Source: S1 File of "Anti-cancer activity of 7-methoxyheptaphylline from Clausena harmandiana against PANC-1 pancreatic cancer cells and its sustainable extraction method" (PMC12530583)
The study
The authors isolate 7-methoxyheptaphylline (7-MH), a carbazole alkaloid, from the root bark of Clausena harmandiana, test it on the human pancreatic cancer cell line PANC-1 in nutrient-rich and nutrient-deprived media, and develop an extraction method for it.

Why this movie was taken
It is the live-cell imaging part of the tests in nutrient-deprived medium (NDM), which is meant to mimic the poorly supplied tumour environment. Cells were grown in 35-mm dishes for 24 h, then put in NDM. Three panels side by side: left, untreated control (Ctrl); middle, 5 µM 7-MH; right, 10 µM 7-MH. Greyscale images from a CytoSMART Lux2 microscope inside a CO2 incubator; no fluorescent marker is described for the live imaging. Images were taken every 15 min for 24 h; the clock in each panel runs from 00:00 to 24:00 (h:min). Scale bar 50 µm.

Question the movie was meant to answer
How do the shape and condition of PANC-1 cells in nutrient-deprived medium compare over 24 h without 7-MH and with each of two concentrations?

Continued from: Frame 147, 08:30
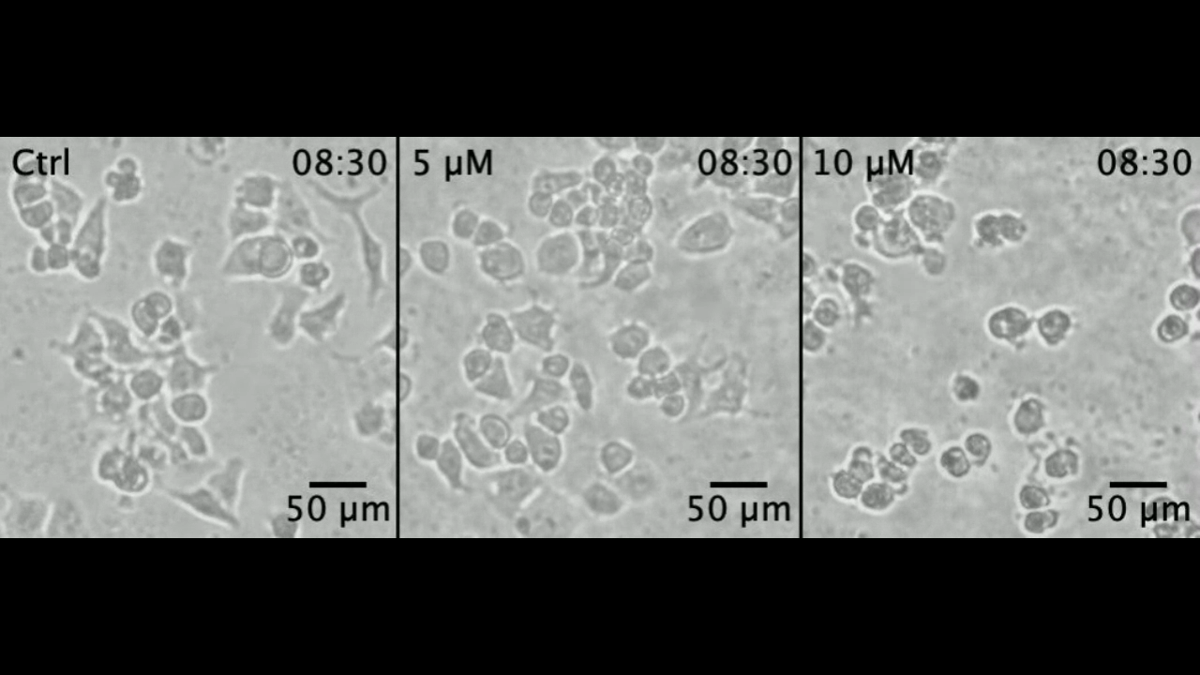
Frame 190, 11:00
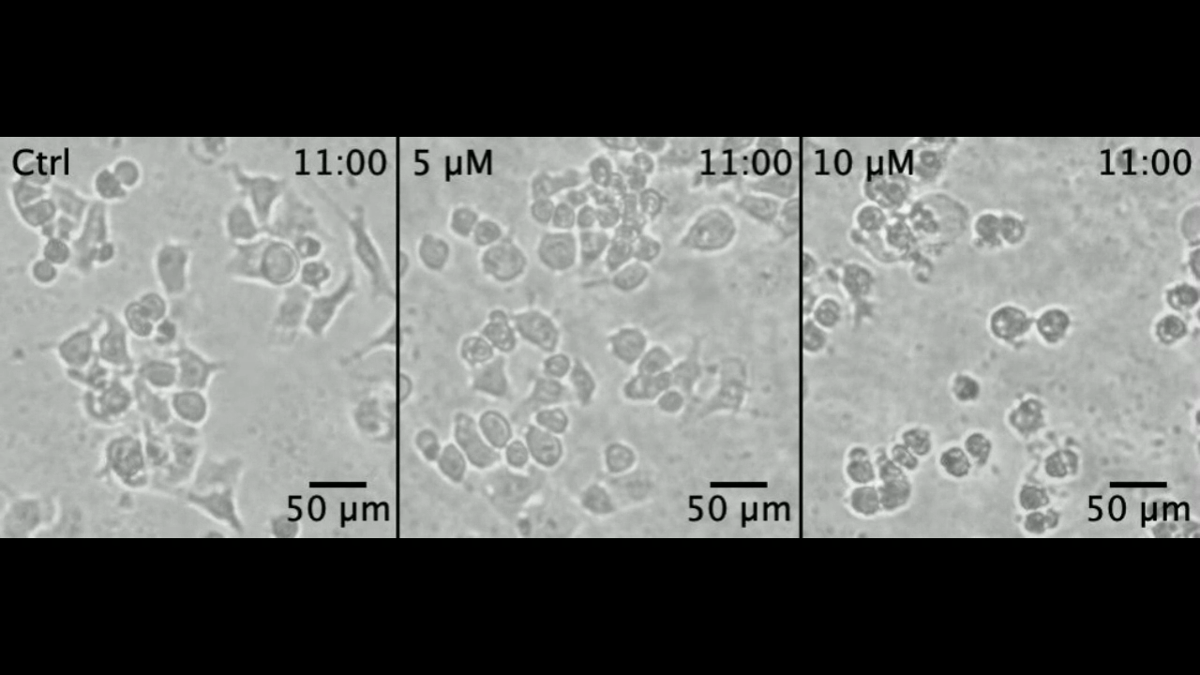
At 10 µM, the island that was reorganising now has a cell in probable lysis. From about 09:15, its outer cell, the one that was enlarging, becomes a large, pale balloon beside coarse, dark remnants, and the balloon persists to 11:00. The lower cell likewise keeps a pale margin around a dark core. This fits water entering through a failing membrane once ion pumping stops, either as primary necrosis or after apoptosis, and strengthens the damage reading at 08:30. Most other 10 µM cells, including the linked pair, stay compact and nearly still, although the oval cell below the pair becomes rougher.

Starved controls still polarise: the ragged top cell of the right-hand island gradually tapers and extends forked processes, while a lone ragged cell smooths and elongates. Yet one lobed control body acquires a large, smooth bubble by 08:45, so ballooning is not unique to 7-MH.

At 5 µM, one cell becomes bubbly inside from about 09:15, probably dying, while cells in the cluster beside the spiny cells broaden. The dose contrast is mainly in lost shape change, with death still patchy.

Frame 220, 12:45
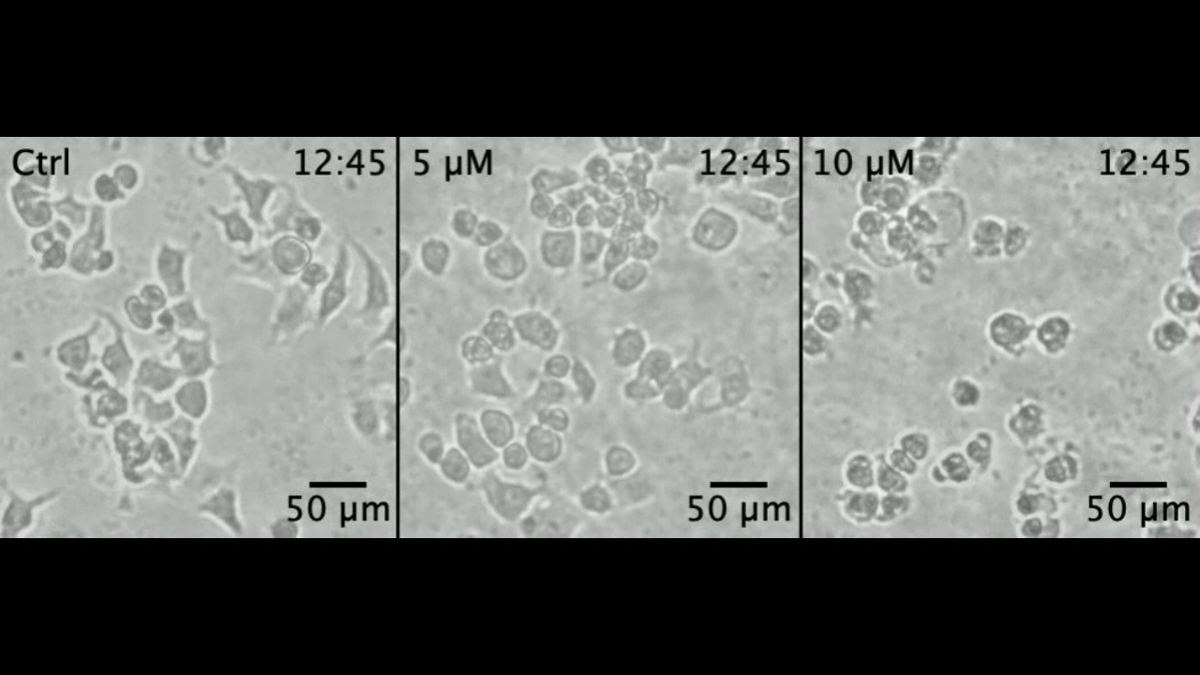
Starved control PANC-1 cells are still building adhesions and shape at mid-experiment, whereas more 10 µM cells now look lobed or blistered. In the central control island, a smooth round cell flattens into a tapered wedge by 12:30, its oval neighbour broadens into a polygon, and a cell too thin to see clearly beforehand gains a defined body beside the dark remnant from about 12:00. That cell probably thickened or crept in, as nothing suggests a division. The partner near the spindle cell also lengthens. Tolerance remains uneven: the ragged cell at the base of this island breaks into coarser lobes.

At 10 µM, a small cell pair becomes irregularly lobed from about 11:45, and cells in the lower cluster develop coarse subdivisions by 12:30. From about 12:00, a cell beyond the linked pair and others below it lift pale blisters from dark cores. This fits blebbing followed by swelling, extending damage beyond the ballooned cell, which persists. None re-spreads.

At 5 µM, a pointed cell beside the large clump rounds up while a pale cell below gains sharp corners, so most remain intact and adhesive.

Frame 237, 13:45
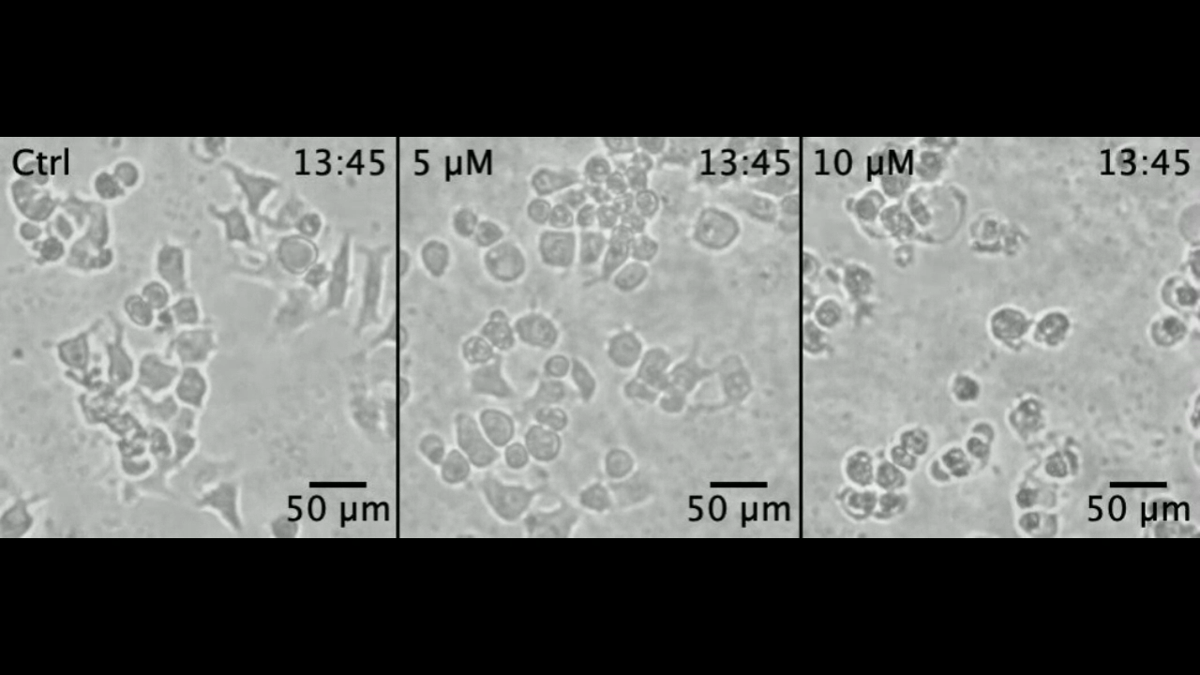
A PANC-1 cell pair at 10 µM now moves from lobed to probably lysed, supporting the damage reading at 12:45. One member keeps a fairly dense body until about 13:00, then pales over the next 45 minutes, leaving a small dark core in a faint, broken outline, while its partner shrinks to ragged remnants. A leaking membrane would let cytoplasm escape and lower refraction this way. Because lobing came first, secondary necrosis after apoptosis is plausible, though shape cannot identify the pathway. The ballooned cell beside them persists, and pale envelopes enlarge around dark cores in the lower cluster and beyond the linked pair. That pair stays mostly compact, so death remains staggered between cells.

Starved controls still reshape: two cells beside the right-hand island straighten into long, parallel spindles, and cells at the left edge of the central island become more angular. The ragged cell below them, however, collapses into a chain of coarse lobes, so starvation alone continues to kill some.

At 5 µM, the spiny cell sharpens its points while most neighbours hold their shape, so active protrusion survives there.

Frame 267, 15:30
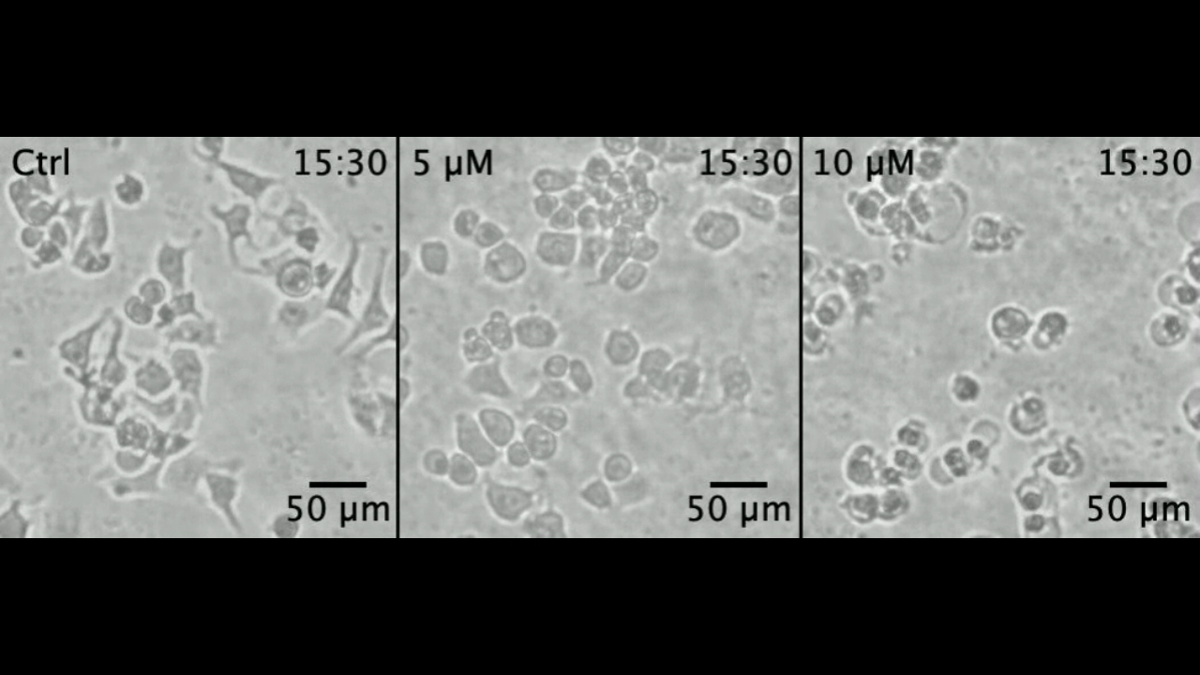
Starved control PANC-1 cells are still extending and adhering after 15 hours. A star-shaped cell sends a thin process toward a large round neighbour, linking them by 14:30, and keeps it through 15:30. Nearby spindles splay their ends, and cells at the left of the central island draw out long points. Sustaining these shapes takes cytoskeletal work, so energy supply evidently holds in many controls. Yet the smooth bubble that had hung on a lone lobed body since about 08:45 pales at 15:00 and is gone at 15:15, leaving a dark, rough core. It probably burst or detached, so loss of a swollen envelope also occurs without 7-MH.

At 5 µM, the spiny cell I cited as evidence of active protrusion blunts its points, and it and the faint cell beside it become coarser with less distinct outlines by 15:30. This may be retraction or early damage, while most neighbours remain smooth.

At 10 µM, pale balloons beside several lower-cluster cells enlarge by 15:30, probably from swelling as volume control fails. The smaller member of the linked pair grows a pale bubble from about 14:30, while the larger rounds, and none of these cells re-spreads. Damage is spreading, though still unevenly.

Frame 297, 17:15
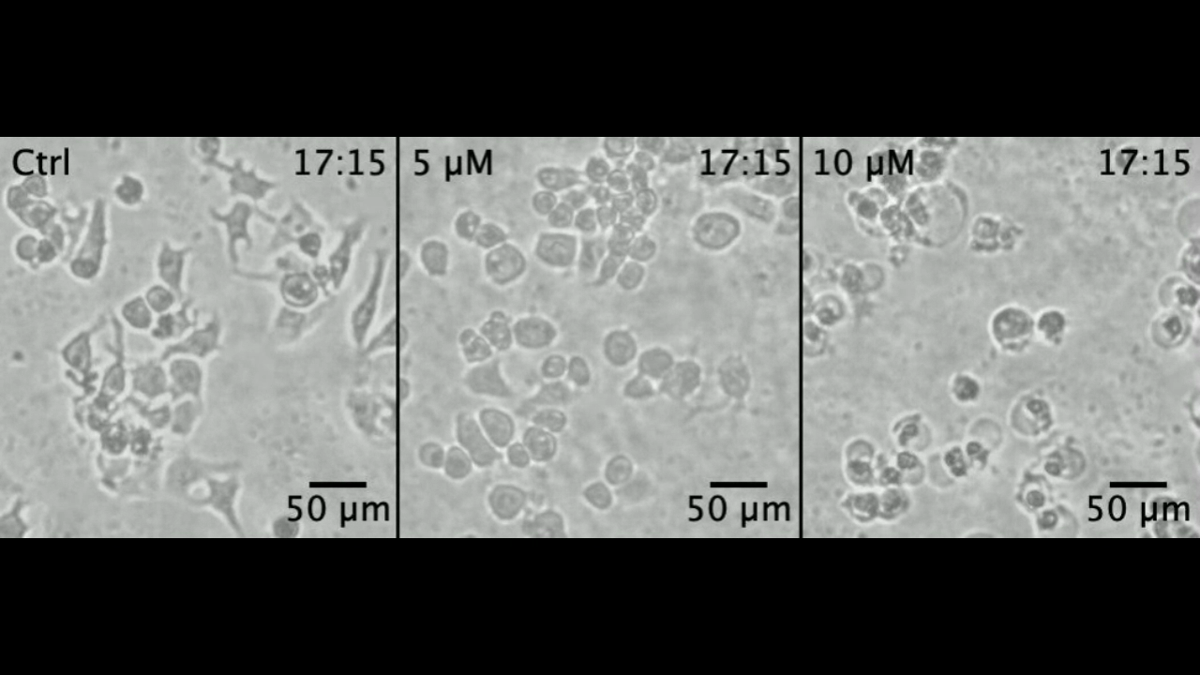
Ballooning is becoming the common fate of PANC-1 cells at 10 µM, rather than an isolated event. In the lower cluster and neighbouring cells, dark, condensed remnants increasingly sit inside or beside pale, rounded envelopes, and a bubble beside the ragged group at the left edge swells from a small bleb at 15:30 to a large, pale sphere by 17:15. Water is probably entering as ion control fails, while the dense contents collapse. The larger member of the linked pair stays round and coarse. Its partner loses its pale bubble between 16:30 and 17:15 and is left dark and condensed.

At 5 µM, the spiny cell and its row regain clearer outlines, so retraction now fits better than the early damage I suggested at 15:30. A pointed cell at the bottom also rounds up without breaking, so spreading may be weakening here while integrity holds.

Starved controls keep the process linking the star-shaped and round cells, but losses continue: the base of the central island breaks into dark lobes by 16:30, and a small angular cell above fragments between 16:30 and 17:15. Its neighbour instead tapers into an intact wedge.

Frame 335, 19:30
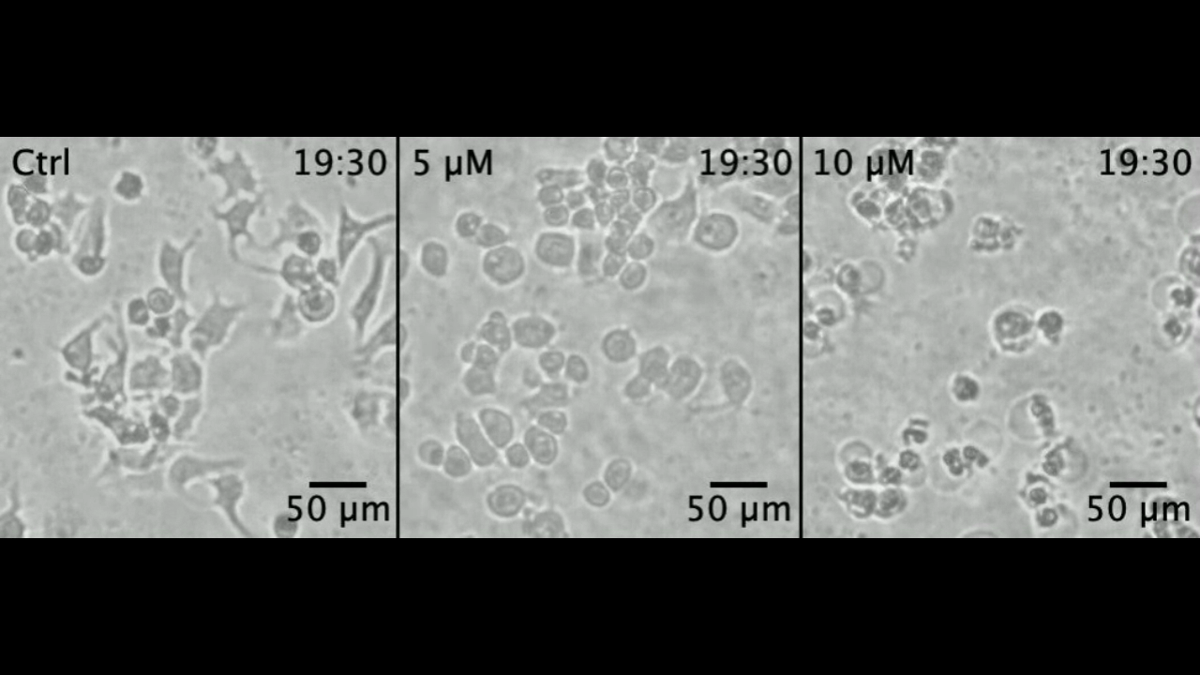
PANC-1 cells at 10 µM now pass from swelling to probable rupture. The large balloon that had persisted since about 09:15, roughly 50 µm across, collapses between 18:00 and 18:15 to a smaller outline around coarse remnants. In the lower group, another pale envelope is largely lost by 18:00 around its dense core. Sudden collapse after hours of swelling suggests a weakened membrane finally gave way, though detachment of a bleb is possible. The larger linked cell also becomes coarser and scalloped, and a thin, pale envelope starts to lift from it.

At 5 µM, a cell between the large clump and its round neighbour spreads into a pointed, tapering shape from about 18:00, and the spiny cell smooths into an oval with a tail. A triangular cell instead rounds up, so adhesion varies but cytoskeletal control survives.

In the starved control's central island, an angular cell withdraws its tail and broadens into a finely spiked polygon, while a smooth neighbour shrinks and darkens by 18:00. Beside the double-rimmed round cell, a thin sheet draws up into a compact, lobed body between 18:30 and 19:15, still tethered to the star-shaped cell, as the round cell shifts aside intact. If the sheet was a host around it, the host contracted and released it.

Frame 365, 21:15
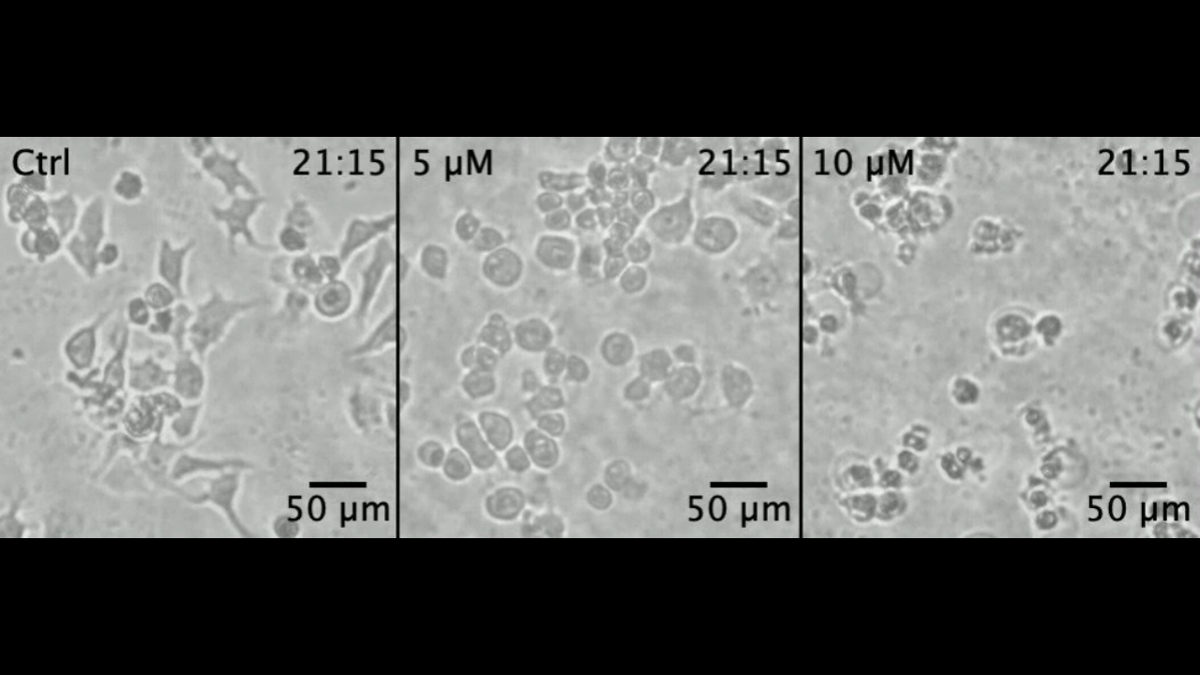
Starved control PANC-1 cells still follow two courses, collapse and renewed spreading, whereas the 10 µM cells change only by swelling or losing envelopes. In the control, the process from the star-shaped cell thins until it is lost by 21:15. The lobed cell it reached breaks up around 20:45, leaving a pale bubble beside dark fragments, so the link probably failed as that cell died. The base of the central island also becomes a mass of coarse lobes. Yet a tapered cell near the upper-left clump flattens into a broad diamond as a small dark body separates at its side, and the spiked polygon keeps its broad sheet, so actin and adhesion still work there.

At 10 µM, envelopes at the right edge and in the lower group shrink or vanish around compact remnants, extending the probable rupture. The larger linked cell does the opposite: its thin envelope widens around a shrinking core, while its partner stays condensed.

At 5 µM, most cells remain smooth and intact. The tailed oval cell loses its tail. A very thin cell, visible for hours only as a faint disc around a dark spot, draws in from about 20:45 and is a ragged, spiky body by 21:15, with small dark bodies at its former edge. This is probably retraction of a flattened cell, though early death is possible. This dose seems to reduce spreading more than survival.

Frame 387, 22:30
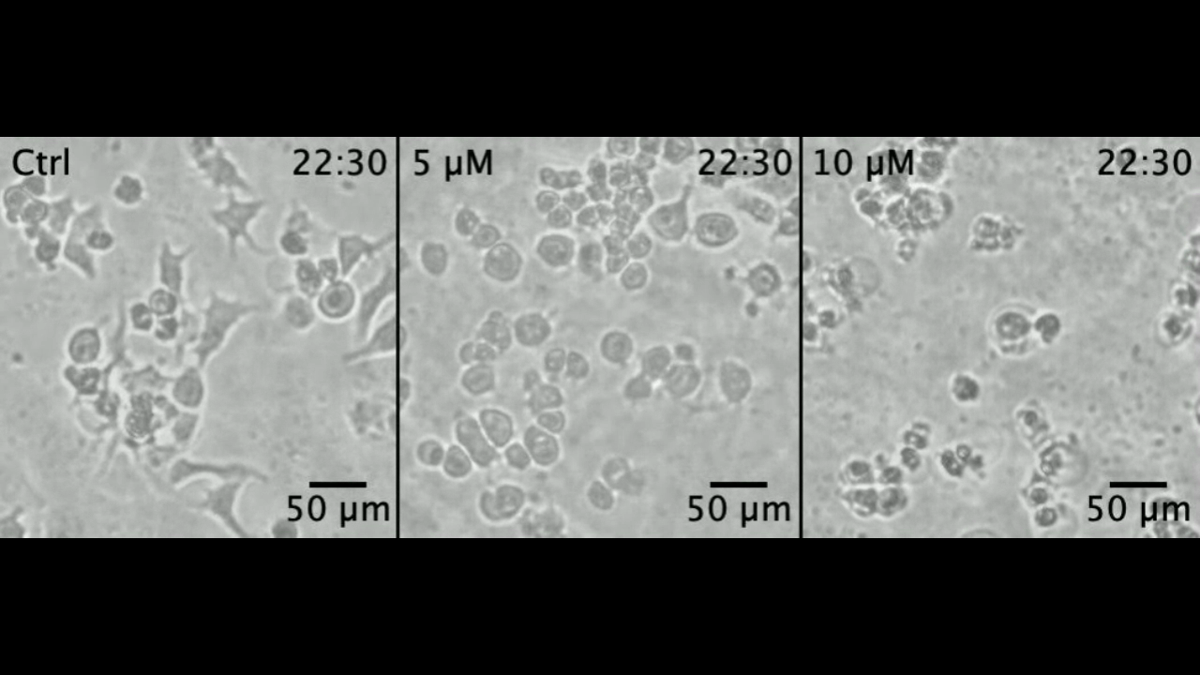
Starved control PANC-1 cells are now losing some spread shapes as well as gaining them, so tolerance in the central island is fraying late in the run. Its teardrop-shaped cell gradually withdraws its pointed tip and is round by 22:30, with a smooth margin that fits loss of adhesion without rupture. The elongated remnant beneath it contracts into a coarse clump by 21:45, and a pale balloon grows beside another remnant below, so swelling also occurs without 7-MH. A pale, fringed cell in the middle of the island thins and loses its clear lower edge from about 22:15, while the spiked polygon beside it stays spread. In the upper-left clump, a pale bubble beside a dark body vanishes between 22:15 and 22:30, probably a bleb bursting or detaching, as at 10 µM. The broad diamond stays spread while the dark body at its side shifts onto its edge; engulfment is possible but not shown.

At 5 µM, the ragged cell condenses by 22:00 into a dark, round body with blobs on thin tethers, fitting retraction fibres with blebbing or early death. Most neighbours stay smooth and rounded.

At 10 µM, the condensed remnants and linked pair barely change, and none re-spreads.

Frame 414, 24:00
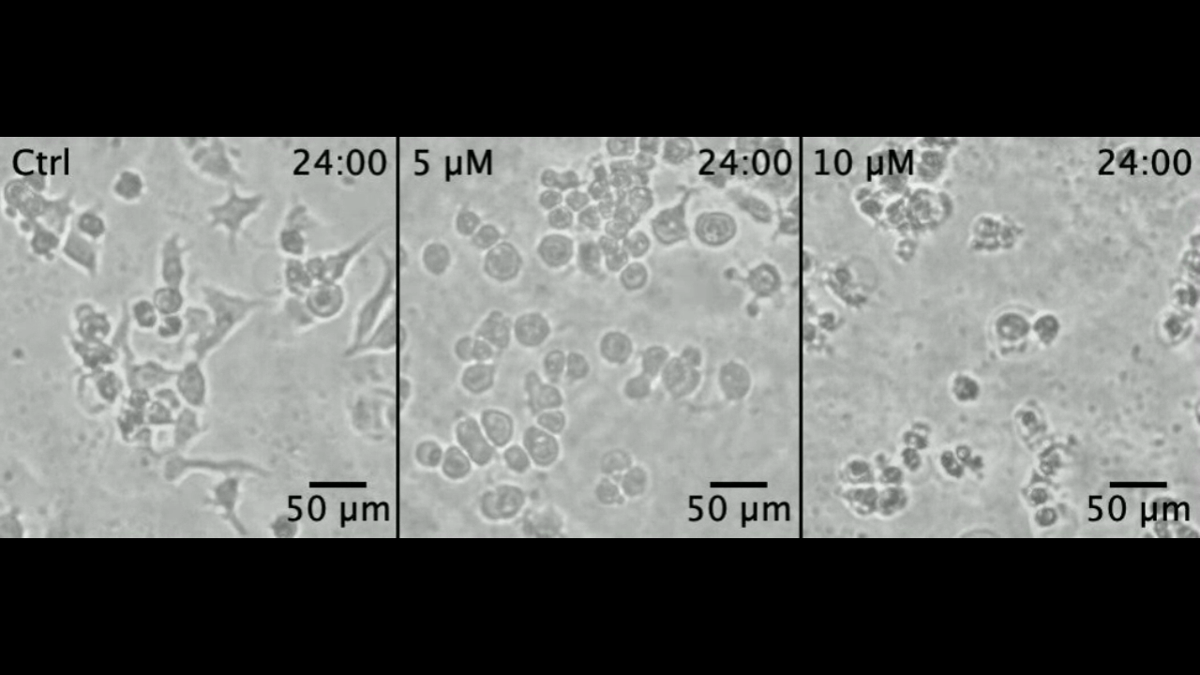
Starved control PANC-1 cells end the day with death and active spreading side by side. The cell that had rounded at the edge of the central island stays smooth until 23:15, then bulges into lobes by 23:30 and coarsens through 24:00. Its rounding, which I read at 22:30 as simple loss of adhesion, now looks like a step before apoptotic-type blebbing. On the island's other side, the spiked polygon draws out into a broad, triangular sheet, and a right-hand island cell narrows into a long taper. The dark body beside the diamond stays separate, so engulfment is not supported.

At 5 µM, most cells remain rounded and intact, but not all: in an isolated group at the bottom, one cell sprouts small blebs from about 23:00 and another turns pale and coarse, probably the start of death. One pointed cell beside the large clump shortens.

At 10 µM, pale envelopes at the left edge and in the lower group are largely lost, consistent with rupture, leaving condensed remnants, although the larger linked cell still has one.

Starvation alone thus kills some cells, 5 µM mainly coincides with reduced spreading and only scattered damage, and 10 µM with widespread loss of integrity. Single, initially unequal fields and shape alone cannot establish dose effect or death pathway.

